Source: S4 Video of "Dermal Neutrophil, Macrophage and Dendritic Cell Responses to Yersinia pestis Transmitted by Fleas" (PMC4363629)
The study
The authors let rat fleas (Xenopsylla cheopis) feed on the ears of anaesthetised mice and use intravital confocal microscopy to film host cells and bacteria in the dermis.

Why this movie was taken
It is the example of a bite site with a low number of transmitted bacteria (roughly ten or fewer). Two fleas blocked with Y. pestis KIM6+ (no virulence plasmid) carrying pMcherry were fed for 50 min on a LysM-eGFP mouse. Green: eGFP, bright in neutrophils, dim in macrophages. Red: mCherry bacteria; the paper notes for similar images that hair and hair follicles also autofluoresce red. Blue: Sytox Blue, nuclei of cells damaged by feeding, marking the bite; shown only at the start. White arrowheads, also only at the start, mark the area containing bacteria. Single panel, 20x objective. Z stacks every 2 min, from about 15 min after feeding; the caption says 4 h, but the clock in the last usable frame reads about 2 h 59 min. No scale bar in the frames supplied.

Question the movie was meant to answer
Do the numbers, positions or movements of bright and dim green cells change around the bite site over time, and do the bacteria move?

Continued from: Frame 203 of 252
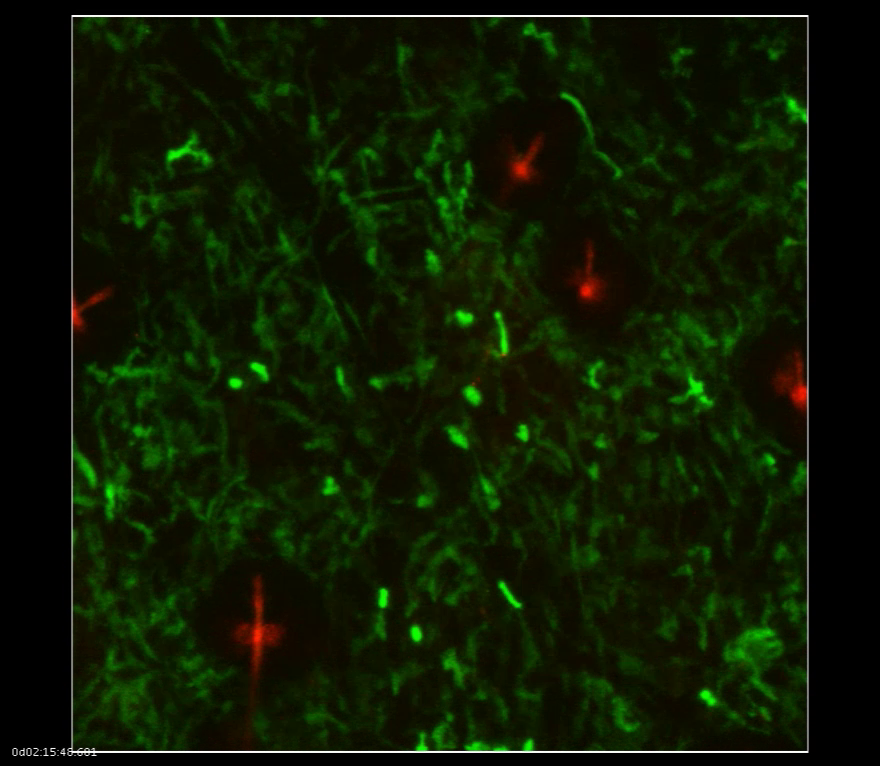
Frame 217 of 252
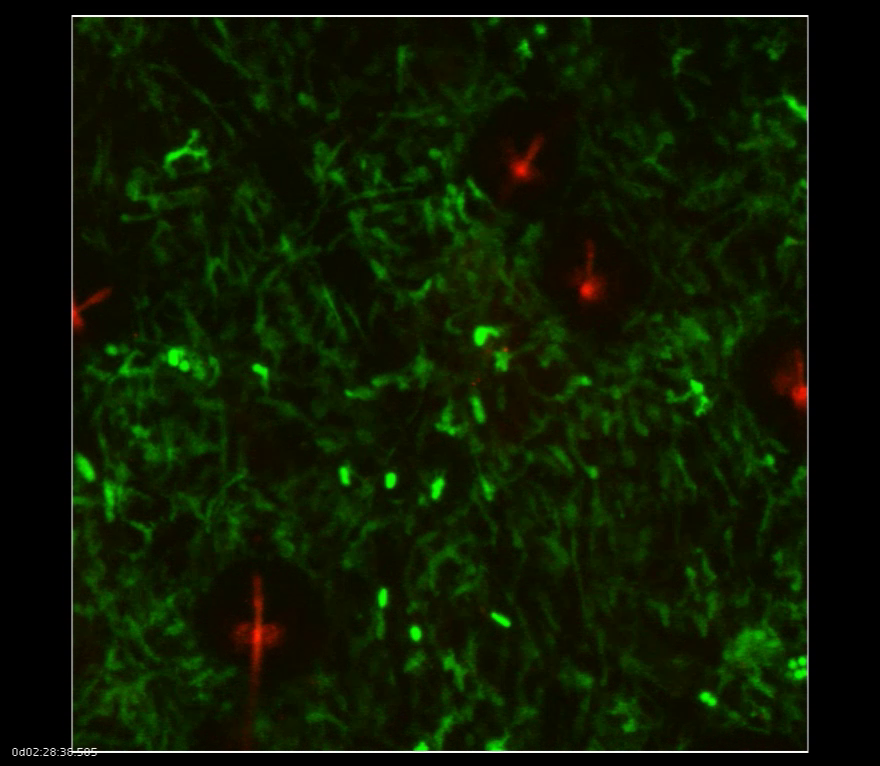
The neutrophils at the bite now stay in its neighbourhood and keep touching one another, and one more reaches the first mCherry specks. By 138 min the first two press together just beyond these specks, separate by 141 min with one against the specks, and meet again at 146 to 149 min. Meanwhile another of the cells that advanced last time crawls on, bright at first and then dimmer, and by 149 min it lies against the brightest speck, so about three cells are there. The earlier leader backs away to its follower, returns to the second group of specks, then shifts off again. Local retention plus slow recruitment fits better than a swarm; short-range cues such as LTB4 or bacterial products could cause it.

A bright crawler follows a fairly steady path toward the wound from 141 to 149 min, but remains well short.

Far from the bite, several round cells stay in line for about 5 min, then the group reappears farther along the same track, probably slowed or replaced in a vessel. Neither group of specks is carried off by this repeated contact. The macrophages are not static: dim cells cover about twice as much of the tissue around the bite as they did before 110 min, and their net movement is still inward.

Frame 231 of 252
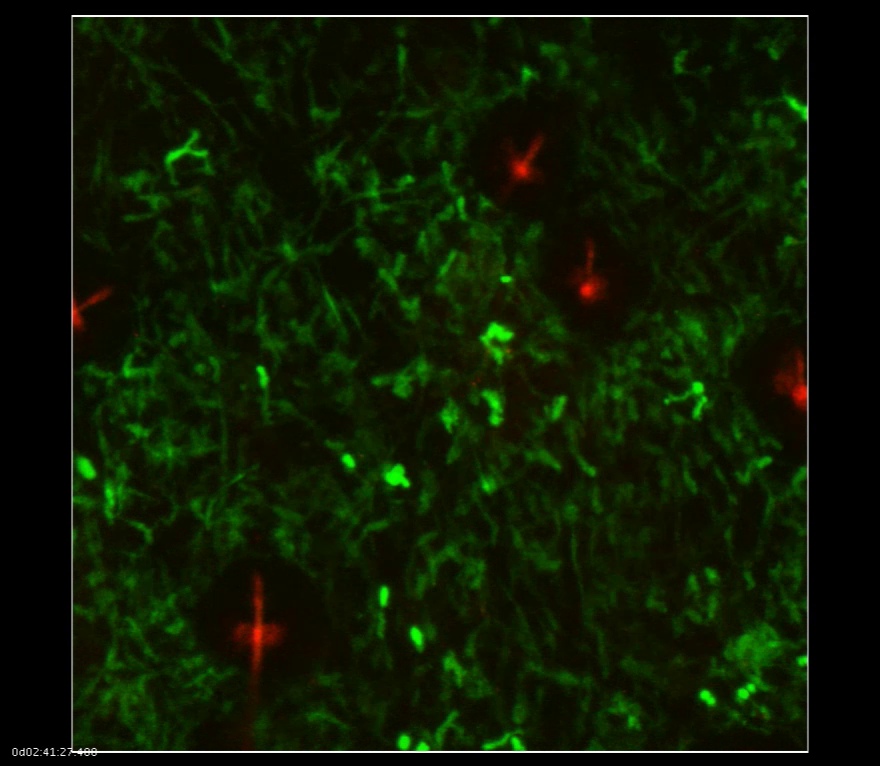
The neutrophils keep gathering around the bite, and one more probably reaches its edge. The crawler that was well short at 149 min pauses and changes shape until about 154 min, then moves steadily toward the wound. By 161 min it overlaps a neighbour just short of the second group of mCherry specks. At the first specks, two bright cells touch, separate by 156 to 159 min, then pack together again. The cell that arrived beneath them spreads over the specks themselves and stays through 161 min, now intermediate in eGFP; it may be a neutrophil lying deeper or a monocyte or macrophage. It is the most persistent contact with the bacteria so far, though overlap is not proof of uptake.

Farther out, two or three neutrophils meet and part without advancing, so the cue does not capture every nearby crawler. Round cells far from the bite again line up and clear around one that stays, which lengthens in place.

The dim macrophages keep closing in: they cover more than twice the earlier area around the bite, while distant tissue shows no such gain. One of them draws in a long process and becomes compact, as a cell does when it switches from sampling in place to crawling, unless the process left the imaged depth. Both groups of specks remain in place.

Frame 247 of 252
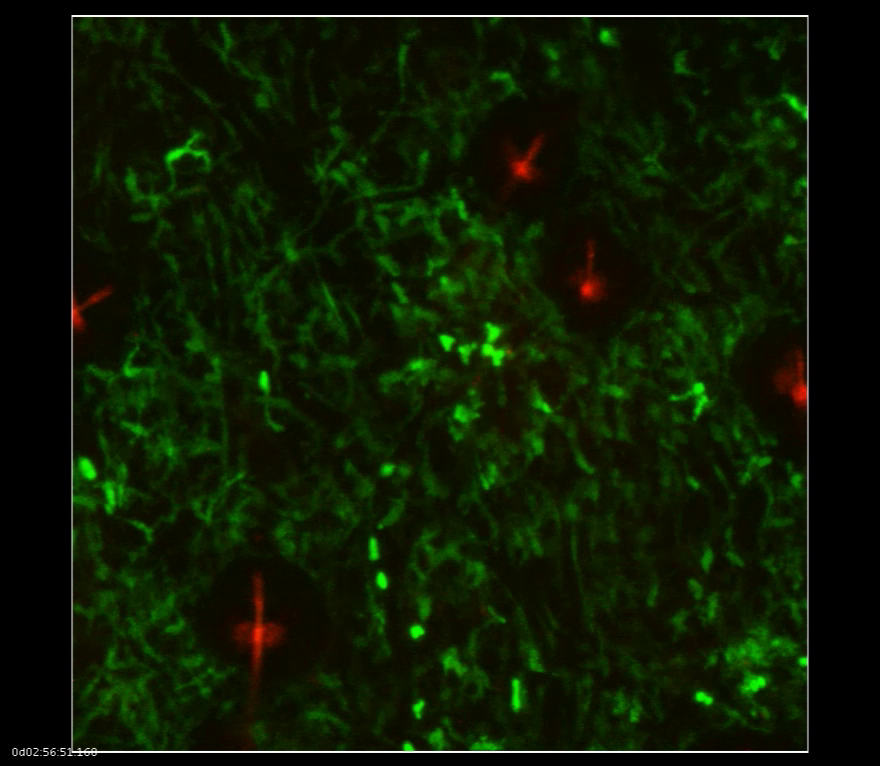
The neutrophils now pack more tightly around the first *Y. pestis* specks, giving the densest gathering at the bite so far. By 169 min those already there press into one compact mass. The bright cell or cells near the second specks stretch into a long, thin form directed toward that mass, then leave their earlier place. By 177 min about four bright bodies lie at or just beside the first specks, though touching lobes make the count uncertain. This looks like redistribution within the site rather than new arrivals, probably through short-range signals such as LTB4, and the group remains small.

Farther back, two neutrophils draw together by 169 min but do not advance. Three small round bodies near them at 172 min then mostly disappear, and one elongated cell probably crawls away from the bite toward the compact cell by the follicle. The cue's reach over neutrophils therefore remains limited.

The macrophages respond more broadly: dim cells all around the bite still shift inward and form a looser, ragged ring outside the neutrophils, some of them branched and intermediate in eGFP. Both groups of specks stay where the neutrophils found them. Despite close contact, the bacteria are not visibly carried away, and uptake remains unresolved.

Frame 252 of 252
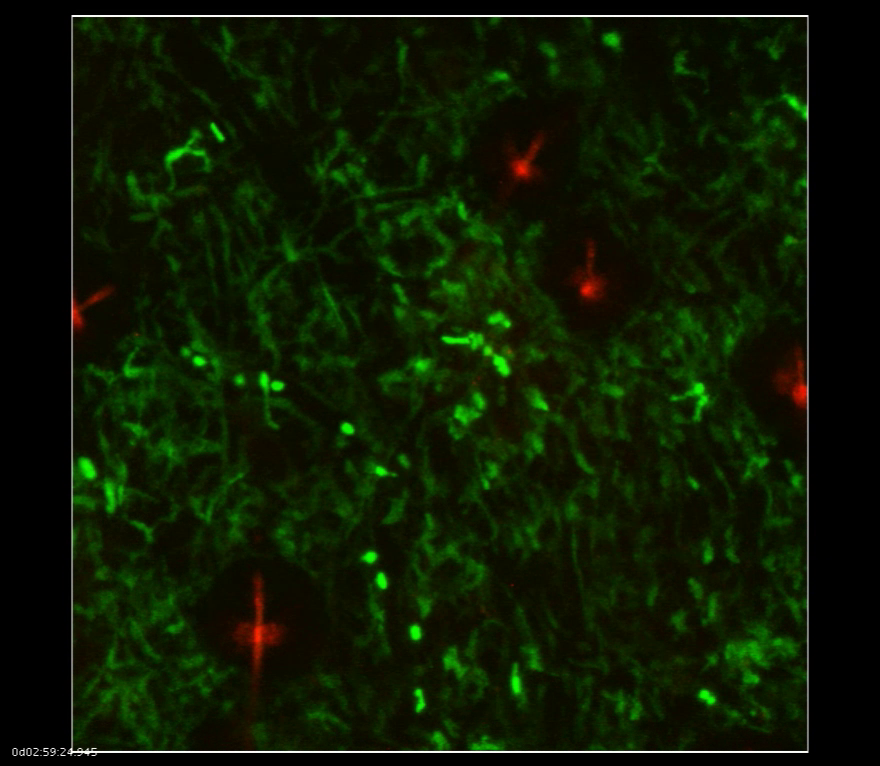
The neutrophils at the bite loosen within a single scan, from 177 to 179 min, so the tight packing I described was a passing configuration and not a stable swarm. Their compact bodies rearrange into a loose chain: one stretches away as a thin rod, one lies apart, and others remain beside the first mCherry specks. This fits short-range attraction that retains cells without fixing them, as no self-amplifying LTB4 relay seems to have taken hold.

Several round cells suddenly lie along a line between the bite and the nearby follicle, probably in a vessel as in earlier transits, though the movie ends before showing whether they stay.

Over three hours, this lightly inoculated bite has gathered only a handful of neutrophils, mostly after 115 min, and the bright-cell total of the whole field has not risen. The dim macrophages have also answered, creeping inward until they cover well over twice their earlier area around the bite. The faint speck pair has not moved. The brightest speck has crept about one neutrophil width away from it, always overlapping the dim eGFP structure it began on, so a macrophage may hold it or local tissue may have shifted. Wound and bacterial cues cannot be separated within this field, and uptake remains unproven.

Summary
Flea mouthparts killed dermal cells and left a few *Y. pestis* specks, creating a small wound within a mesh of macrophages. In other wounds, damage products and bacterial cues call neutrophils from blood, and LTB4 can amplify that call. One bright, probably neutrophil, cell was at the bite from the start. For about 115 min (clock time, starting roughly 15 min after feeding), neutrophils between the bite and the nearby follicle crawled, met and parted without a lasting shared direction. They clustered at 97 min, then dispersed. Rounded cells appeared and vanished along shared lines, probably venules.

Recruitment became clear at 115-125 min, when a second neutrophil reached the bite. Others advanced by 136 min; one reached the first specks by 149 min, and another the bite's edge by about 161 min. They packed together at 177 min but loosened by 179 min, so short-range attraction probably retained them without a stable swarm. The dim macrophages responded too: still for about 75 min, they then slipped inward, faster after 110 min, and gathered around the bite. The bacteria were not visibly carried away.

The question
Largely yes. Bright-cell area within about five cell widths of the bite rises roughly fivefold, from one cell to about five, with directed movement mainly in frames 191 and 203, retention in 217 and 231, and packing then loosening in 247 and 252. Frames 107 and 161 show little earlier effect. The bright-cell total of the whole field does not rise, so much of this may be redistribution from nearby tissue; entry from blood is unresolved. Dim-cell cover around the bite goes from about 4 to 11% of the area, with inward net movement that other points in the field do not share, and no gain farther out. A simple change of focus would not give that pattern. The faint bacterial pair stays fixed; the brightest speck creeps about one neutrophil width while overlapping dim eGFP. Uptake remains unresolved. In the paper's uninfected-bite movie (S1), neutrophils form a denser, lasting cluster at a bite by about 77 min, so bacteria are not needed for recruitment. One bite of each kind cannot show whether bacteria change it.

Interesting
1. Two bright, stationary cells far from the bite change from largely spindle shapes (frame 1; one soon shows a short side process) to clearly branched forms (217, 252). They may be LysM-positive macrophages or dendritic-like cells sampling tissue, so not every bright cell need be a neutrophil. I am confident of the shape change, but not of identity. Ly6G and macrophage labels, with unbitten ears, would test this.

2. The neutrophil cluster at 97 min (frame 161) forms short of the bite and breaks up by 102-110 min. It could be a brief LTB4 relay, an unseen injury or a shared path. The clustering is clear, the cause is not. LTB4-receptor blockade and a death dye kept on throughout would separate these.

3. The dim cells' inward movement begins around 75-100 min, before the second neutrophil arrives. They may sense the wound directly rather than follow neutrophils, or monocytes and dimmer neutrophils may contribute. Monocytes shield lesions behind the first neutrophils in other tissues (PMC8648768). I am confident of the gathering, less of its onset and of cell identity. A macrophage reporter with neutrophils depleted, at sterile and infected bites, would test it.

